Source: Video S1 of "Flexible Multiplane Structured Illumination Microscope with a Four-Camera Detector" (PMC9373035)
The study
The authors build a structured illumination microscope (SIM) in which four cameras, each set at a different focus, record four focal planes at once without moving the sample in z. They try it on several kinds of sample.

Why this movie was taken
It demonstrates the 3D time-lapse mode on live, otherwise untreated Hep-G2 cells. Mitochondria are labelled with MitoTracker Red CMXRos, the only dye. Colour shows depth, not different markers: the bar at the left runs from 0 µm (yellow) through orange and pink to 1.6 µm (blue). The same field is shown twice: left, widefield reconstruction (WF); right, MAPSIM, a computed SIM reconstruction. Raw images from these uncooled cameras contain hot pixels (fixed bright specks), so isolated dots need not be biological. 60 frames, 3 s apart, about 3 min; 250 ms exposure; 60× oil objective, 37 °C. Scale bar 5 µm; the panels seem to be a crop of the 88 × 88 µm field. No clock is printed.

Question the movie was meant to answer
How do the position, shape and depth of mitochondria behave over about 3 min, and how do the two reconstructions of the same data compare?

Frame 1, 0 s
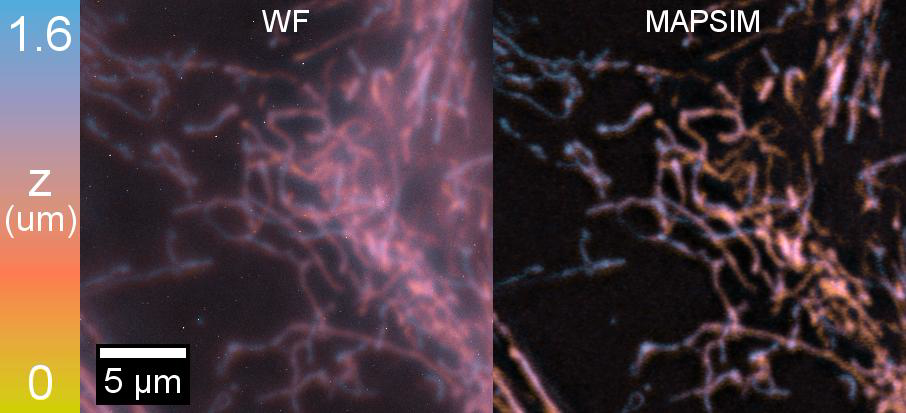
These Hep-G2 hepatoma cells carry their mitochondria as a branched network of tubules, which make ATP by respiration and are continually reshaped. In mammalian cells generally, mitofusins and OPA1 fuse the tubules, DRP1 cuts them, often where ER and actin constrict them, and kinesin and dynein pull them along microtubules. MitoTracker Red CMXRos enters mitochondria driven by their membrane potential and then binds covalently to thiols of proteins and peptides [PMC11083894], so labelling shows they were energised when loaded but is a poor gauge of later changes in potential. With no drug added, the movie probes resting motion, remodelling and depth over three minutes.

At the start the network looks healthy: mostly long, smooth tubules with three-way junctions and closed loops, and little of the swelling or beading typical of stressed mitochondria. Tubules crowd into a dense band, probably perinuclear, beside a sparse area that may be nucleus. Most outlying strands lie nearer the 1.6 µm end of the range while the band sits lower. A separate bundle of thick parallel tubules across a dark gap, perhaps in a neighbouring cell, is also low. Depth helps separate true junctions from tubules merely crossing. MAPSIM resolves individual tubules in the band where out-of-focus haze merges them in widefield.

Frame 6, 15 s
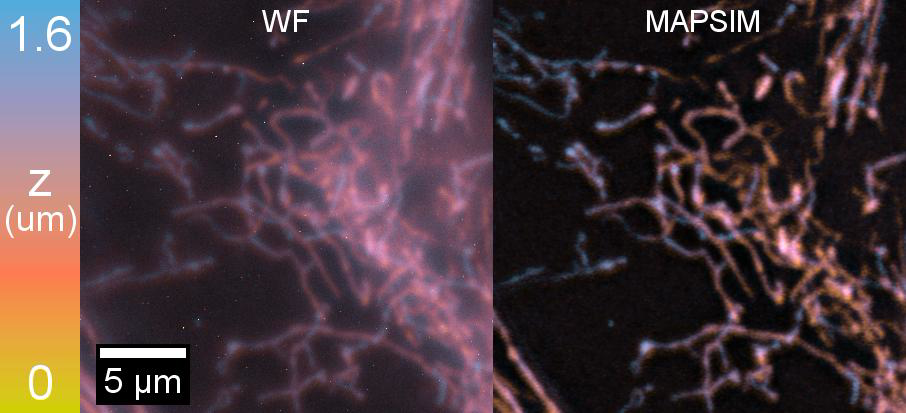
Within 15 s the cell remodels its mitochondria locally while the overall network holds its shape. Most junctions and the outlying strands stay put, probably held by microtubule and ER contacts, and the clearest movement involves tubules in and beside the dense band. Along the band's edge, a tubule and the arm of a short hooked mitochondrion lie end to end at 0 s with a gap of half a micrometre or less. By 3 s the gap has closed, and the two form one line with a thin waist that persists to 15 s. A neighbouring tubule whose end had touched that hook is separated from it by a narrow gap from 9 s on. Higher up, two tubules come end to end into a nearly continuous line, another bends into a cup, and the curled tubule above the band straightens its free limb into a wider arch.

Motor pulling on microtubules probably brings the ends together, and the bending suggests pulling or pushing on flexible, partly anchored tubes. The meetings could be fusion and the gap fission, but touching or crossing tubules would look similar; sustained joint movement would favour fusion.

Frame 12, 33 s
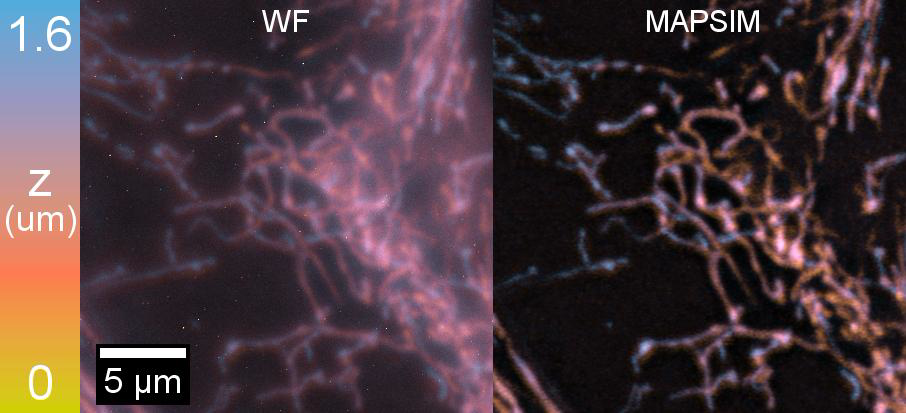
The cell breaks one fine branch in two and changes how a long bridging mitochondrion connects, while the overall network and its depth layout hold. A side branch about 2 µm long, running from the long lower tubule to the edge of the dense band, thins at its middle and parts by about 21 s. Its inner half shortens to a bright node on the parent by 33 s, and its outer half stays beside the band as a separate, high-lying piece. DRP1-driven fission followed by elastic retraction could explain this, but so could two mitochondria that were only touching end to end.

The tubule bridging the central network and the lower group begins joined to a high-lying horizontal tubule. That join weakens at about 21 s, and by 27 to 33 s the bridge runs into the long diagonal tubule instead. Fusion and fission, or sliding at a crossing, could explain the swap.

The tubule that met the hook still ends in it at 33 s, which makes fusion more likely there, though without mixing of contents it isn't proven. The tubules remain slender, with no general swelling or fragmentation to suggest imaging stress.

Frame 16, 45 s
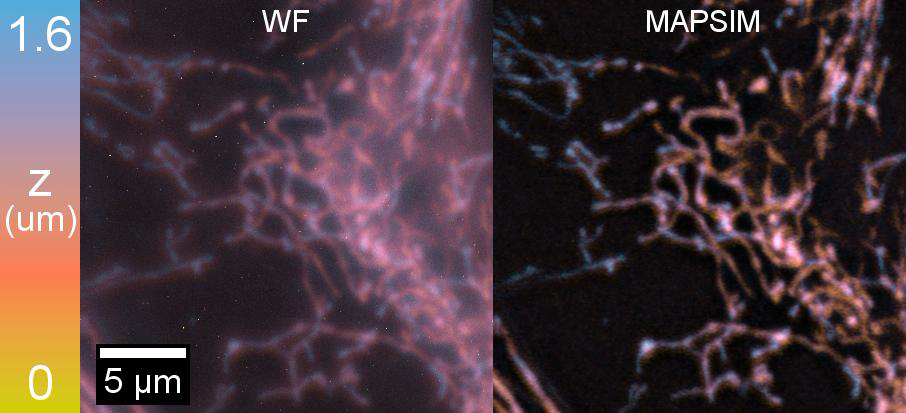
The cell cuts or releases the end of a fine branch and appears to hand it to another mitochondrion, while straining one link between its parts. A thin, wavy, high-lying tubule of the central network is whole at 33 s, but by 36 s it is in two. The inner part draws back to a short blunt end, and the outer piece, over a micrometre long, moves to the short stalk of the straight outlying strand and forms a fork with it from about 39 to 45 s. Fission followed by docking or fusion would explain this, with motor pulling carrying the piece across. Two abutting tubules separating would look the same.

The bridge stays even until 39 s, then becomes thin and dim along its upper part at 42 to 45 s, and its foot looks only weakly joined to the group below. That may be stretching or an early constriction; no clean break is visible, so I wouldn't call it fission.

Meanwhile the lower dense band rearranges its tubules into curved, nested arcs, probably bent by motors. The outer half of the broken side branch loses its contact with the band by about 42 s and stands free. The hooked mitochondrion remains joined to its partner, further favouring fusion.

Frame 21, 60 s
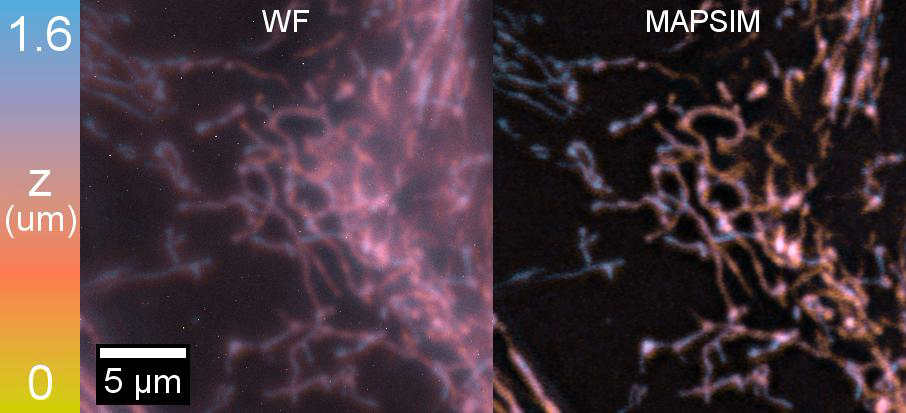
The cell now reshapes its mitochondria mainly by bending and rounding them, and gives up one small cross-link in the lower group. The outlying mitochondrion left of the central network, an open, forked shape at 45 s, draws its arms together by about 51 s into a narrow loop that persists at 60 s. Its free ends may have fused, but one arm lying over another would look the same. The arched mitochondrion above the band and a loop at its edge also become rounder, probably as motor pulling or anchorage changes along flexible tubules.

The bridge to the lower group remains continuous and looks more even along its upper part. This weakens the case for an early constriction there; brief stretching or a small depth change fits better. In the lower group, the oblique link between the long tubule and its descending branch thins and parts by 57 to 60 s, leaving a short stub, through fission or a lost contact. The fork on the outlying strand's stalk persists, but its added arm shortens. The nested arcs in the lower band lose their clear outline, showing that this arrangement was transient, while most tubules stay slender.

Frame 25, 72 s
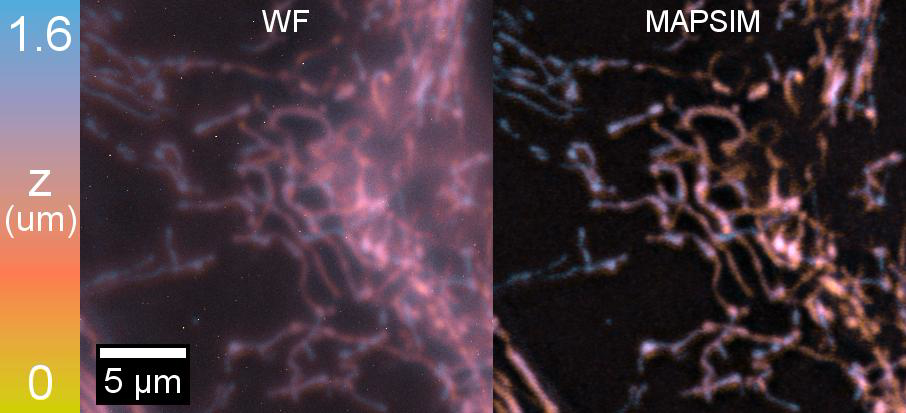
The cell returns its long bridging mitochondrion to its first partner, then lets it go slack. At 60 s the bridge's upper end still runs into the long diagonal tubule. By 63 s it has come away and lines up again with the high-lying horizontal tubule it was joined to at the start, while its foot stays at the lower group. The bridge is still nearly straight at 66 s but bows into a clear curve by 72 s. That suggests lower tension or a push along its length, probably from shifting motor forces or anchorage. Fission and fusion could explain the changes of partner, but a swap that reverses also fits a tubule sliding at a crossing.

In the lower group, the two halves of the side branch that parted at about 21 s meet again by 69 s and form an upturned hook that persists at 72 s. Fission followed by refusion of a pair is known from other cells [PMC3359327], but three seconds of contact is too short to tell fusion from docking. The borrowed arm on the outlying strand's stalk is no longer visible by 69 s, probably drawn in or absorbed. The rest of the framework holds.

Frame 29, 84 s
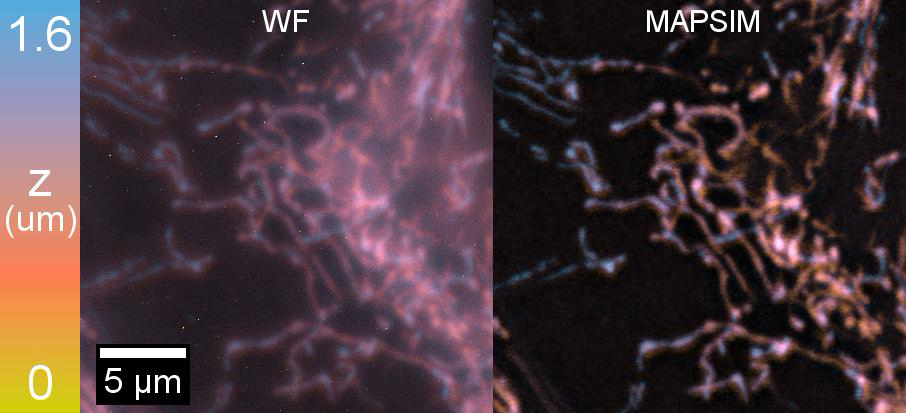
One mitochondrion abruptly loses most of its label while its neighbours keep theirs. In the separate low-lying bundle, a thick tubule is bright along its visible length at 75 s, falls to about a third in one frame and to about a fifth by 81 s, leaving a faint outline in the same place. The part of it visible in widefield dims too. A one-tubule change this fast is not ordinary bleaching. Sudden depolarisation with loss of unbound dye is my guess, and CMXRos can photosensitise illuminated mitochondria [PMC6009383]. But bound dye should remain after depolarisation, so a jump out of the imaged depth is not excluded.

In the lower group, the reunited side branch parts again: joined at 75 s, its outer half is by 78 s a compact body reading lower in depth, and it stays separate. About six to nine seconds of contact fits docking or brief "kiss-and-run" fusion, described in other cells; only mixing of contents could tell them apart.

The bridge keeps its foot, but at 84 s a narrow gap appears in the high-lying horizontal tubule near their meeting point; one frame can't settle whether it is fission. Above the band, the arched mitochondrion curls its far limb inward. The remaining framework holds, with no general fragmentation.

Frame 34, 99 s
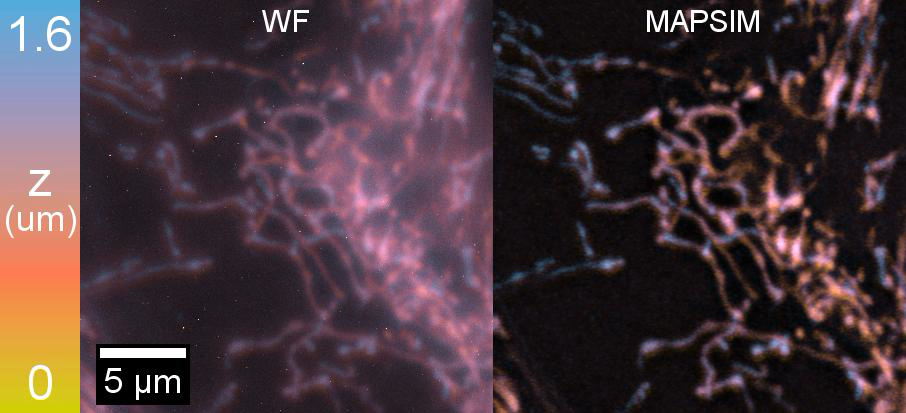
The cell draws separate mitochondria into contact around the bridge, and the link I suspected was loosening is instead re-formed. The gap in the high-lying horizontal tubule does not persist, so brief thinning or depth blur fits better than fission. The bridge's upper end gathers into a bright node, and by 96 to 99 s it meets the horizontal tubule and a short link toward the diagonal one at a Y-shaped junction. Fusion is possible, but overlap in depth isn't excluded.

At the other end, a short side arm on the bridge's foot, present since the start, reaches up toward the tip of the neighbouring tubule and nearly or fully touches it from about 90 to 99 s. A motor pulling on the arm's tip could lift it; docking and fusion look alike at this stage.

Other branches are lost: an L-shaped, high-lying mitochondrion at the far side of the dense band draws in its side arm by 96 s, and the lower group loses a hanging branch, leaving a short piece against its bright node. Retraction could explain both. The tubule that lost its label in the separate bundle stays faint. Gains and losses thus coexist, without general fragmentation.

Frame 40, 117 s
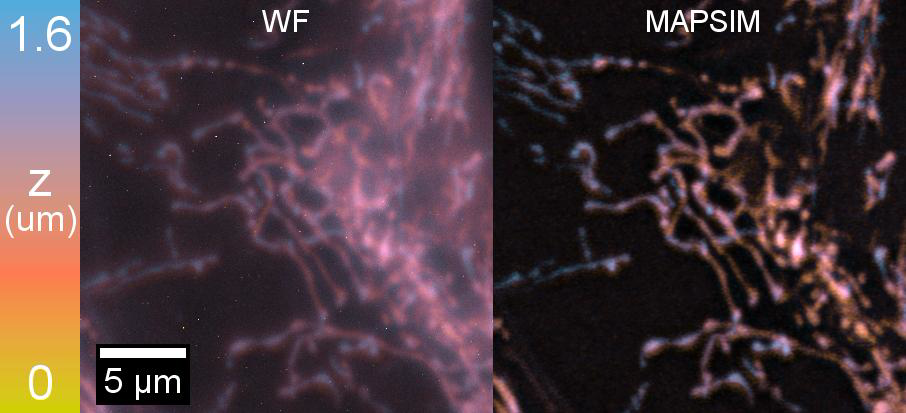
A small mitochondrial fragment changes hands beside the bridge. The side arm of the bridge's foot, in contact with the neighbouring tubule's tip, rounds into a small body by 105 s, leaves the foot by 111 s and stays on that tip through 117 s as its bright end. Fission from the foot followed by docking or fusion with the tip would explain this, but so could a tiny separate mitochondrion shifting between two contacts.

The outlying mitochondrion left of the central network starts to open at about 105 s and is a clear hook with a free end by 117 s. Arms that had only overlapped would explain this most simply, so the ring fusion I allowed at 60 s looks less likely, though fission could also open a fused ring.

The stalk on the straight outlying strand dims to about half at 111 s without moving and is partly back by 117 s. A brief depolarisation is possible, but this high-lying stalk could simply have dipped past the 1.6 µm limit.

The lower dense band again arranges its tubules into nested arcs, clearest at 102 to 105 s, then straightens them along its length. Motor-driven bending or shifts in depth could explain that. The main framework stays tubular.

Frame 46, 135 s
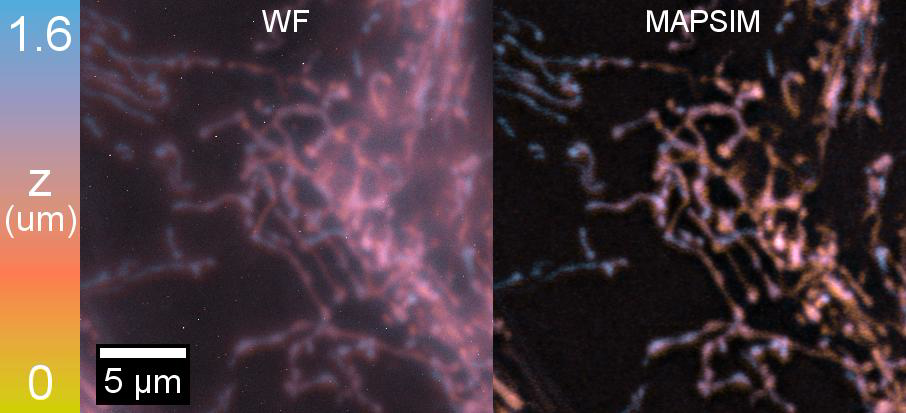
The cell draws out a new thin tubule and rejoins a branch it had lost, so mitochondrial connectivity is still being rebuilt. At the far side of the dense band, a stout mitochondrion tapers into a point by about 129 s, then extends a fine tail that nearly reaches the high-lying body below it by 135 s. The tail reads lower in depth than that body, so contact isn't established. In other mammalian cells the kinesin KIF5B pulls out similar thin tubules along microtubules [PMC7478960] and is a plausible driver here, though a tubule moving into the imaged depth could look similar.

In the lower group, the short piece against the bright node meets the fragment beneath it from about 120 s, making a bent branch that persists to 135 s. Fusion is possible, but so is sustained docking.

Above the band, the nearly closed arch opens by 123 s and keeps a swollen free end, another reversible loop. The outlying hook stays open, and its lower limb dims by nearly half in one frame at 123 s and remains dim at 135 s. Local depolarisation or a tilt out of the imaged depth could cause that. The bridge keeps its foot.

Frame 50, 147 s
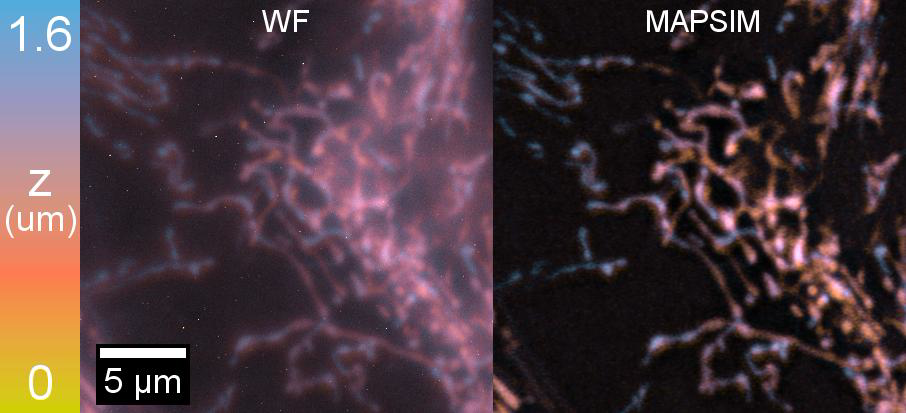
The cell now appears to divide mitochondria beside the long bridge, the most convincing candidate fission so far. The tubule that had joined the hooked mitochondrion at about 3 s narrows by 135 to 138 s at the thin waist near where they met, and from 141 to 147 s it remains two short, blunt pieces. DRP1-driven scission followed by recoil would explain this, and so would an earlier end-to-end docking coming apart; a thin connection below detection can't be excluded. On the neighbouring tubule, the small body received from the bridge's foot separates slightly from the tip, so it had probably docked there rather than fused.

At the far side of the band, the fine tail drawn out earlier disappears and its parent becomes wedge-shaped, so that extension was short-lived. Another thin thread, from a tapering mitochondrion above, curves to the band's edge from about 141 s, probably pulled along a microtubule.

The branch protruding from the network's upper edge fades along its whole length between about 132 and 147 s, in place and in both reconstructions, leaving a faint outline while the tubule it adjoins stays bright. That is not retraction; loss of dye after depolarisation or a move out of the imaged depth could explain it. The bridge bows but keeps its foot.

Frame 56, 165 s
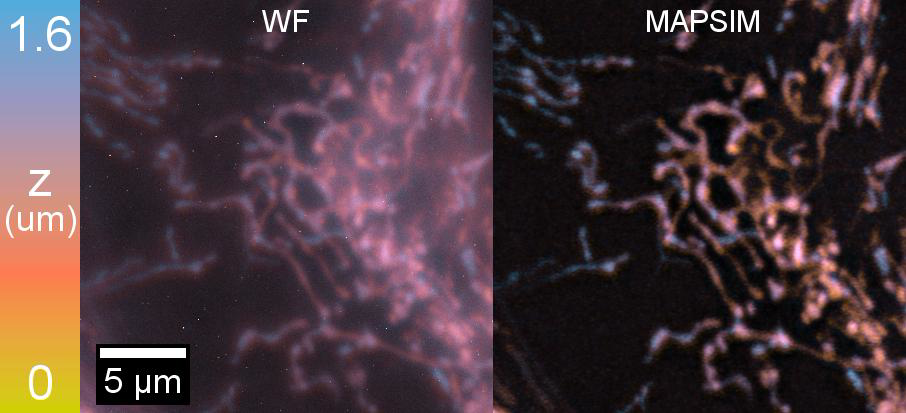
The cell moves a small mitochondrion back toward the bridge. The tiny body beside the slim tubule's tip, which had come from the bridge's foot by 111 s, leaves the tip between 162 and 165 s and then lies close to the foot again, clearly separate. That favours docking at the tip without fusion, followed by motor pulling or drift. The two blunt pieces above remain apart, 24 s after the gap opened, which strengthens the fission reading.

In the separate low-lying bundle, a second thick tubule loses its label between about 150 and 156 s and stays faint, in widefield as well. Losing two tubules there in turn favours dye loss, perhaps from light-driven depolarisation, over chance depth shifts, but a slow tilt of that cell is not excluded.

In the lower group, the high-lying bright node gathers into a compact body, and by 165 s it sits on the long lower tubule as its curled branch thins out. Contact has lasted only a frame or so, so docking or overlap is as likely as fusion.

At the network's upper edge, the faint curved thread toward the outlying strand fades in place by about 153 s, and a straighter, low-lying one appears by 162 to 165 s. The bridge and main framework persist.

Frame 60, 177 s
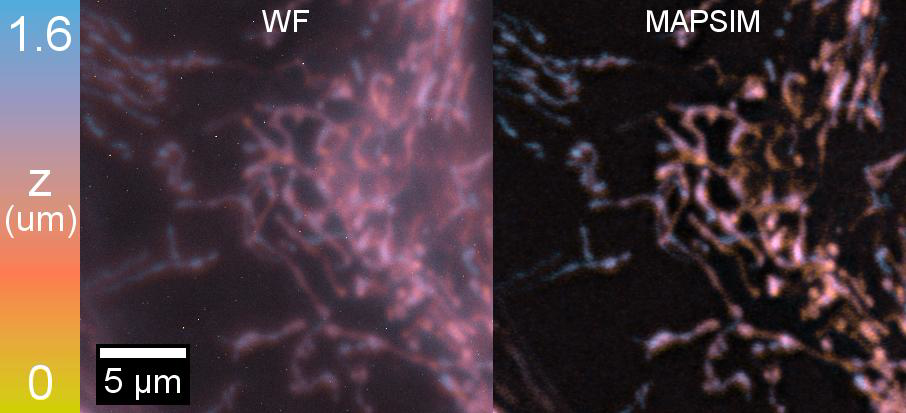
The cell may absorb the tiny mitochondrion that had returned to the bridge's foot. A compact mitochondrion at the band's edge, the lower piece of the divided tubule, puts out a short, fine tail that reaches it at 168 s. By 171 s the tail and tiny body are both gone, and the compact one is brighter. Fusion and recoil would explain this, but that mitochondrion had been nearly as bright at 153 s, so the gain is weak evidence. Loss from the imaged depth or merging into the foot would also fit.

In the lower group, the bright node stays on the long lower tubule and by 174 to 177 s spreads along it, making fusion likelier than the overlap I allowed. The branch reaching out from the central network toward the outlying hook dims to under half by 171 s, then partly recovers by 177 s without changing course. Brief depolarisation is possible, as is a short dip in depth. The bridge straightens by 171 s and thins at its upper part and foot, without a clear break.

After three minutes, the framework and depth layout persist while branches and contacts turn over within seconds, without general fragmentation. MAPSIM separates events in the band that widefield haze largely hides.

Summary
Hep-G2 cells keep their mitochondria as an ATP-producing tubular network, which fusion, fission and motor transport can remodel. MitoTracker shows where the mitochondria are, but not these molecular processes. From 0 to 177 s, the cell preserved the main framework while its branches changed within seconds. A side branch parted by about 21 s; its halves met again at 69 to 75 s and separated by 78 s. A wavy branch broke at 36 s and its outer piece joined an outlying stalk. The long bridge moved from a horizontal to a diagonal tubule at 21 to 33 s and back at 63 s, then bowed. An outlying hook seemed closed at 51 to 60 s and open by 117 s, so overlap is more likely than ring fusion. A thin tail grew by 135 s and was gone by 147 s. A tubule that joined a hooked mitochondrion at 3 s parted near the same site by 141 s and stayed in two, the best candidate fission. Motor pulling and changing anchorage probably explain much of the bending.

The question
The movie answers clearly for position and shape, and partly for depth. At 0, 45, 84, 135 and 177 s, the central network, bridge and outlying strands remain recognisable while local branches bend, appear and disappear. Most outlying mitochondria stay high and the band mostly lower, but fading tubules could be leaving the 1.6 µm range, and depth cannot prove contact. Both reconstructions show the same main tubules and the same abrupt dimmings. MAPSIM separates tubules in the band and the gap at 141 to 147 s better, whereas widefield haze merges them. Neither proves fusion or fission, and the finest MAPSIM detail could include reconstruction error.

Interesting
Single mitochondria lose signal abruptly while neighbours stay bright. Two tubules of a separate bundle (75 to 81 s and 150 to 156 s) and an upper branch (132 to 147 s) stay faint; a stalk (111 s), the hook's lower limb (123 s) and another branch (171 s) dim and recover at least partly. I am sure of the dimming, unsure of the cause. Individual mitochondria do depolarise transiently [PMC8278022], and light provokes this in TMRM-loaded myotubes [PMC4244163], but bound CMXRos should remain, and depth shifts could mimic it. Lower light doses, TMRM and a potential-independent matrix protein in deeper stacks would separate these.

A small body left the bridge's foot by 111 s, rode on a neighbour's tip, returned by 165 s and vanished at 171 s after another mitochondrion's tail reached it. The transfer is fairly clear, absorption by fusion low confidence. Matrix photoactivation would show content transfer.

The bridge's foot stays at the lower group while its upper end changes partners. This suggests stable anchorage at one end. I am fairly sure of the persistence, unsure of the cause. Co-imaging ER and microtubules, then depolymerising microtubules, would test it.

